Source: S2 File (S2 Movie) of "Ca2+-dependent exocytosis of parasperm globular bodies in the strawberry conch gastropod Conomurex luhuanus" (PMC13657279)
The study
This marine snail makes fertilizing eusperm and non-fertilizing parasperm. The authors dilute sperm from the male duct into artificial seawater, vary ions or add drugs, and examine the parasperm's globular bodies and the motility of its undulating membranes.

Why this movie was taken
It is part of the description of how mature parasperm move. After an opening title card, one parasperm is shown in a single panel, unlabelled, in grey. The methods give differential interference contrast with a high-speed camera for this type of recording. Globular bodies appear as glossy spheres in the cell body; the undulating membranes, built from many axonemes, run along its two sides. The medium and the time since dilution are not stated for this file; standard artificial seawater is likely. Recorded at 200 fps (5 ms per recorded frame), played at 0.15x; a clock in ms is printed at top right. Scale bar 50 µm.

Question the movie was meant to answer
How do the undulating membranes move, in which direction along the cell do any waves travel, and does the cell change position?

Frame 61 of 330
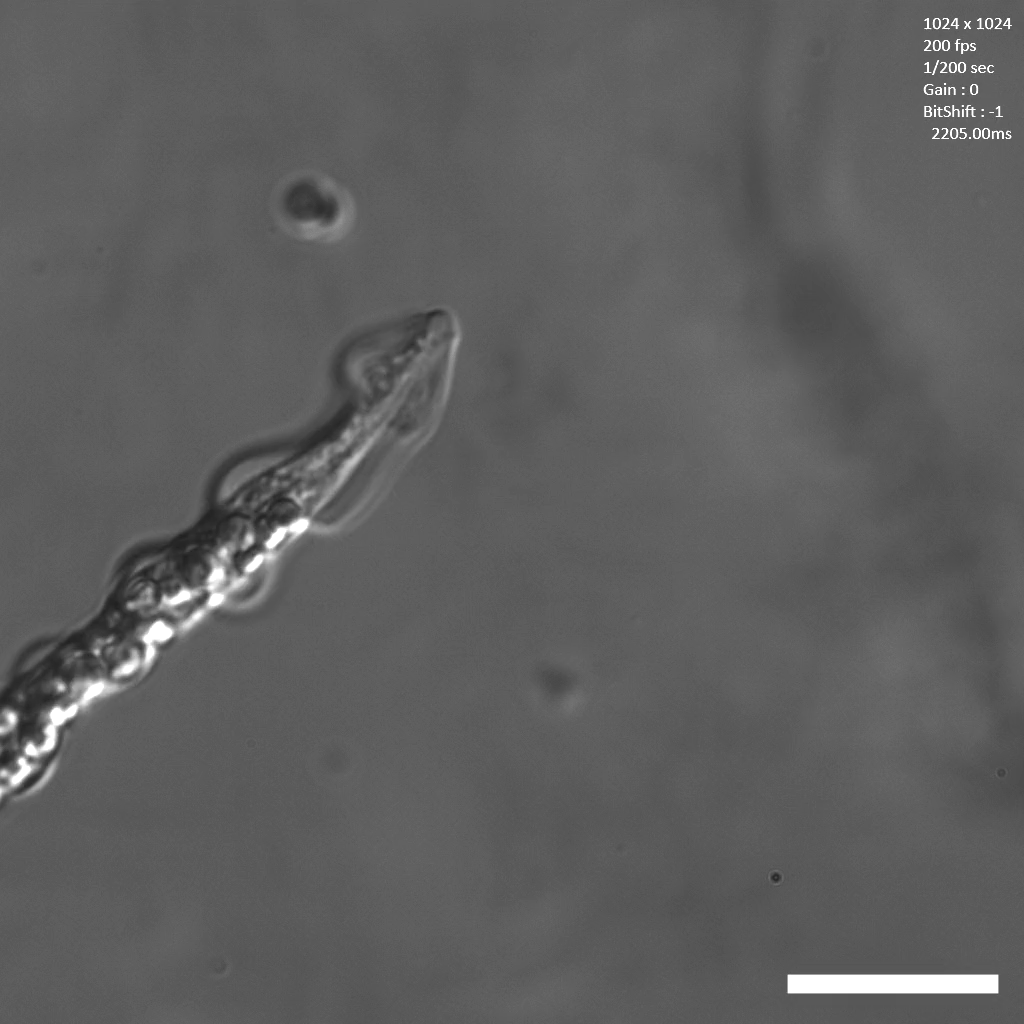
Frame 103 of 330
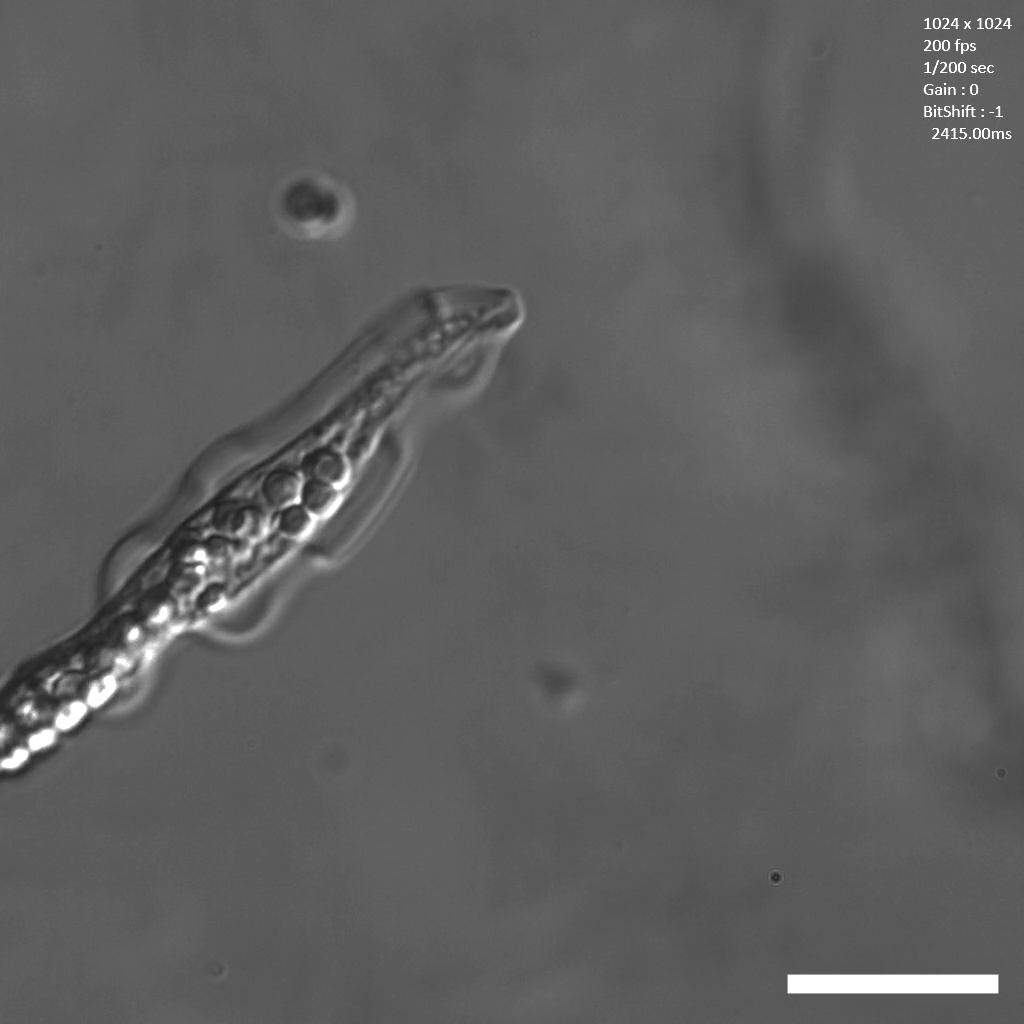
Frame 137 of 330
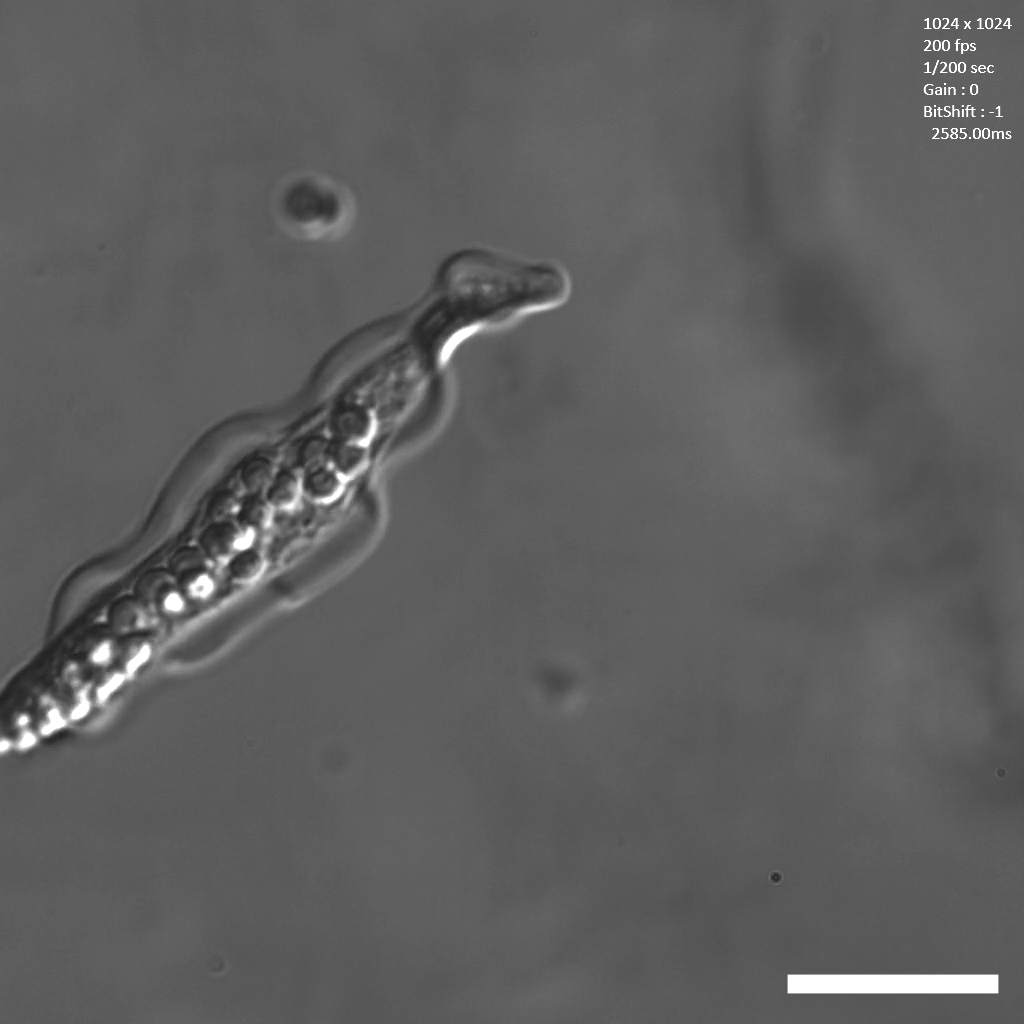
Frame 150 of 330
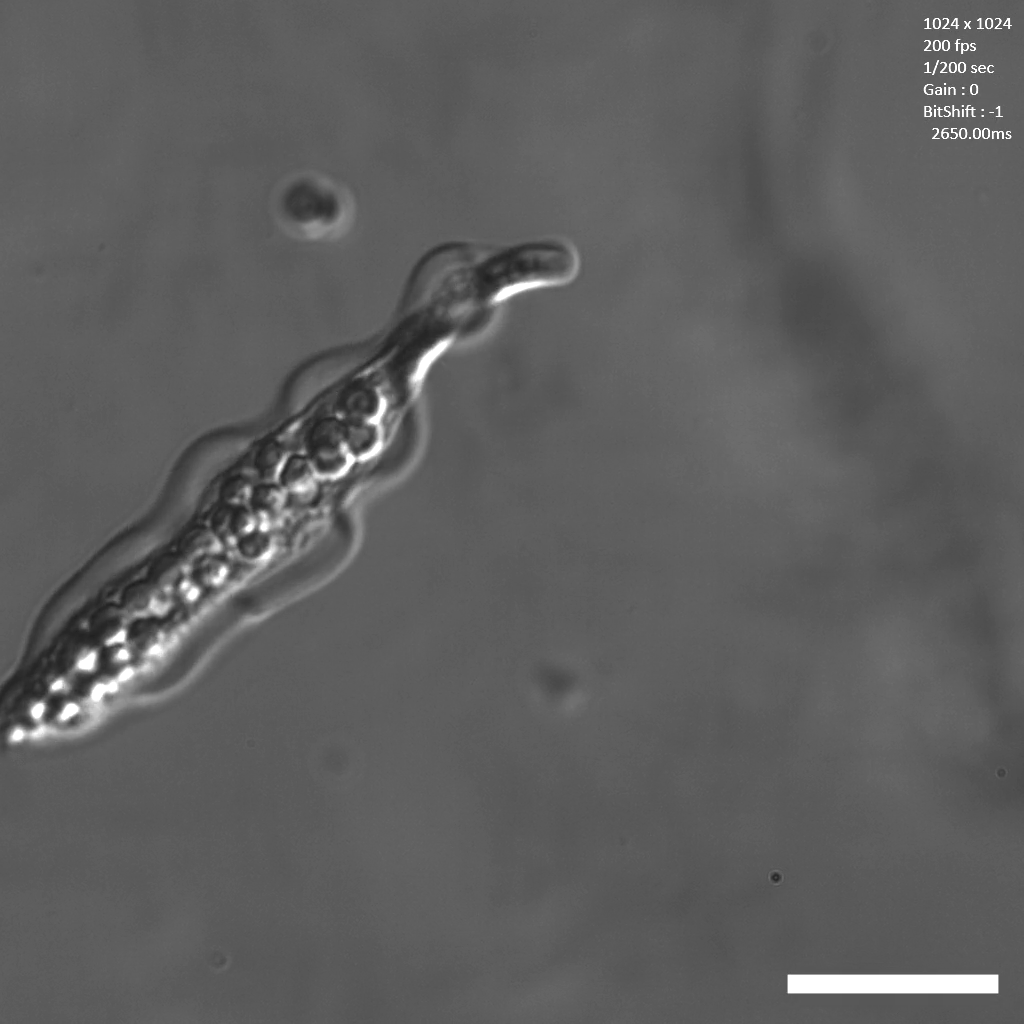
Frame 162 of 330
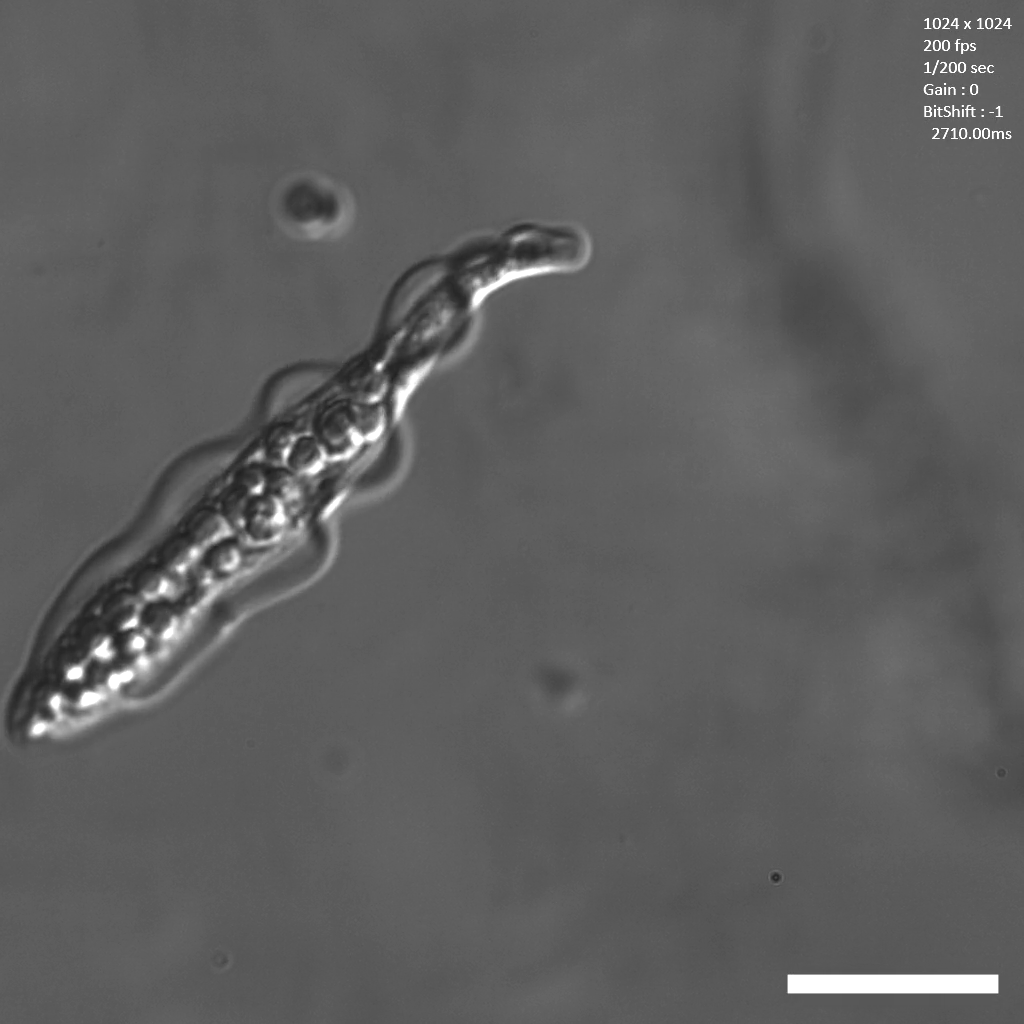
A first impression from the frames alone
The parasperm rolls several times faster than a twisted body passively threading the fluid could, so the membrane wave probably supplies torque as well as thrust. Seen: the outline is widest at the front near frames 104-116, at mid-body near 130-142, at the rear near 160-180, and at mid-body again near 292-300. That gives about half a turn in 0.8 s while the cell moves near 70 µm/s, so it advances only about 110 µm per full turn. The front-to-rear lag implies a twist of about 60° per 100 µm, or one turn in roughly 600 µm. Established: a passively towed twisted ribbon in viscous fluid turns at most once per pitch, and less with slip. Inference: this cell turns about five times more than that limit, so the shape of the beat must drive the roll, for example through a three-dimensional, handed wave. The background mentions no rolling. Rolling could also keep the path straight by averaging out asymmetries such as the bent tip.

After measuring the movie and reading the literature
Twisted snail helper sperm rolls while swimming backward
In one movie, a flat, slightly twisted, non-fertilizing snail sperm cell turned over as it swam, about five times more per distance travelled than its twist alone could cause, so its beating membranes may turn it as well as push it.

The one parasperm in this movie rolls; what turns it is not tested. The clip holds one complete half-turn and about 0.8 of a turn in all, and no second swimmer is supplied.

The cell is flat, so its outline is broad face-on and narrow edge-on. With the 20-22 Hz beat averaged out, the width at each place rises and falls with a half-turn period near 166 frames, 0.83 s. The change starts at the leading end and reaches the rear later, in both broad passes and the narrow pass between, apart from two out-of-order peaks.

A changing outline could be rocking, so the globular bodies were used. In a frame travelling with the cell, four leading bodies in frame 111 reappear in frame 276 as a mirror image, within 2.1 pixels against 17 for the same face. I marked these after noticing the likeness, so a test without marks was added. A half-turn should mirror the picture and also reverse its DIC contrast. That match peaks at a lag of 160 frames, close to the width period: 0.42 against 0.24 for the same face, in 10 of 10 overlapping frame pairs, with at most 0.32 at wrong positions. Other tests were weaker: plain correlation was undecided, blob matching only favoured mirroring, and an automatic four-body match gave 13 of 20 but failed its own control.

The front-to-rear lag gives a twist of one turn in 445-514 µm. The phase is continuous, so a tight pitch near 110 µm is ruled out. At 65 µm/s the cell advances about 108 µm per turn, so it turns 3.9-6.2 times more than a perfect screw of its own twist. The reader's "five times" holds.

The torque source is inference. A rough estimate needs 850-2000 pN µm; net thrust along the twisted membranes gives about 50-160. A handed, out-of-plane beat is the most economical source, about 60%. The bent tip, up to 11 µm off axis, was not modelled and remains the main rival. Flow and wall effects are not fully excluded.

The source text and supplements, as searched, describe backward swimming by wave propagation and no rolling; its figures could not be opened. The earlier paper on this species gives speed and wave direction, with no rotation passage found. Trypanosomes roll by shape drag and Chlamydomonas by a nonplanar beat. This is a new example, in one cell, of a known behaviour. Two-plane imaging, and forward against backward swimmers, would test the cause.

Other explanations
1. Rocking or a torsional wave without net turning, about 5%. For: only about 0.8 turn recorded; mouse sperm can alternate roll sense (PMC6023239, abstract only). Against: opposite face shown; same front-to-rear order in both passes, which a reversal of a fixed twist would invert. Later reversal is not excluded.
2. Passive threading by the measured body twist, about 5%. Against: rate 3.9-6.2 times the limit; no pitch near 110 µm.
3. Roll from the bent leading tip acting as a tighter screw, about 20%. For: tip up to about 11 µm off axis, swinging from side to side; drag on a chiral shape is given as the cause of trypanosome rolling (PMC5308837). Against: the required lever is several times the tip offset. The tip trace is not a rigid sinusoid (fast swing, frames 205-255). No simulation was done, so it stays open.
4. External flow or wall torque, about 10%. Two specks did not move, but they may be stuck or on the optics; wall distance unknown.
5. Focus or outline artefact, under 3%. Against: internal bodies rearrange with the outline and mirror as predicted.

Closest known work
PMC9271582 (opened by word search; its figures and videos not seen) is nearest in subject: same species, two lateral membranes, backward swimming by posterior-to-anterior waves, at 24.5 ± 10.6 µm/s. No rotation, roll or twist passage was found. New here: the half-turn, the twist pitch and their ratio, in 1 cell (65 µm/s).
PMC5308837 (opened) is nearest in mechanism: trypanosomes roll as they swim and drag on their chiral shape is given as the cause. Here the measured body twist is too weak for that.
PMC7617974 (opened): Chlamydomonas rolls at 1-2 Hz from a nonplanar beat; same proposed kind of cause, different organelle.
PMC4354980, PMC8387022, PMC6023239, PMC9790903, PMC10729817 (abstracts only): rolling mammalian sperm. Older parasperm papers (Nishiwaki 1964; Koike and Nishiwaki 1980; Buckland-Nicks) could not be read and may mention rotation.

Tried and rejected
Plain mirrored-patch correlation: undecided, because mirroring also reverses DIC contrast. Automatic four-body matching: 13 of 20 frames for mirroring, but it failed its own positive control, so it counts for neither side; Hough circles mixed, poor control. Tip offset as a roll clock: not a clean sinusoid (the version in a check was cropped after frame 255). Rear-body mirror comparison by eye: inconclusive. One of 12 beat windows gave the opposite wave direction, probably phase unwrapping when edge-on. Handedness and absolute roll sense: not obtainable. First segmentation run returned no output.

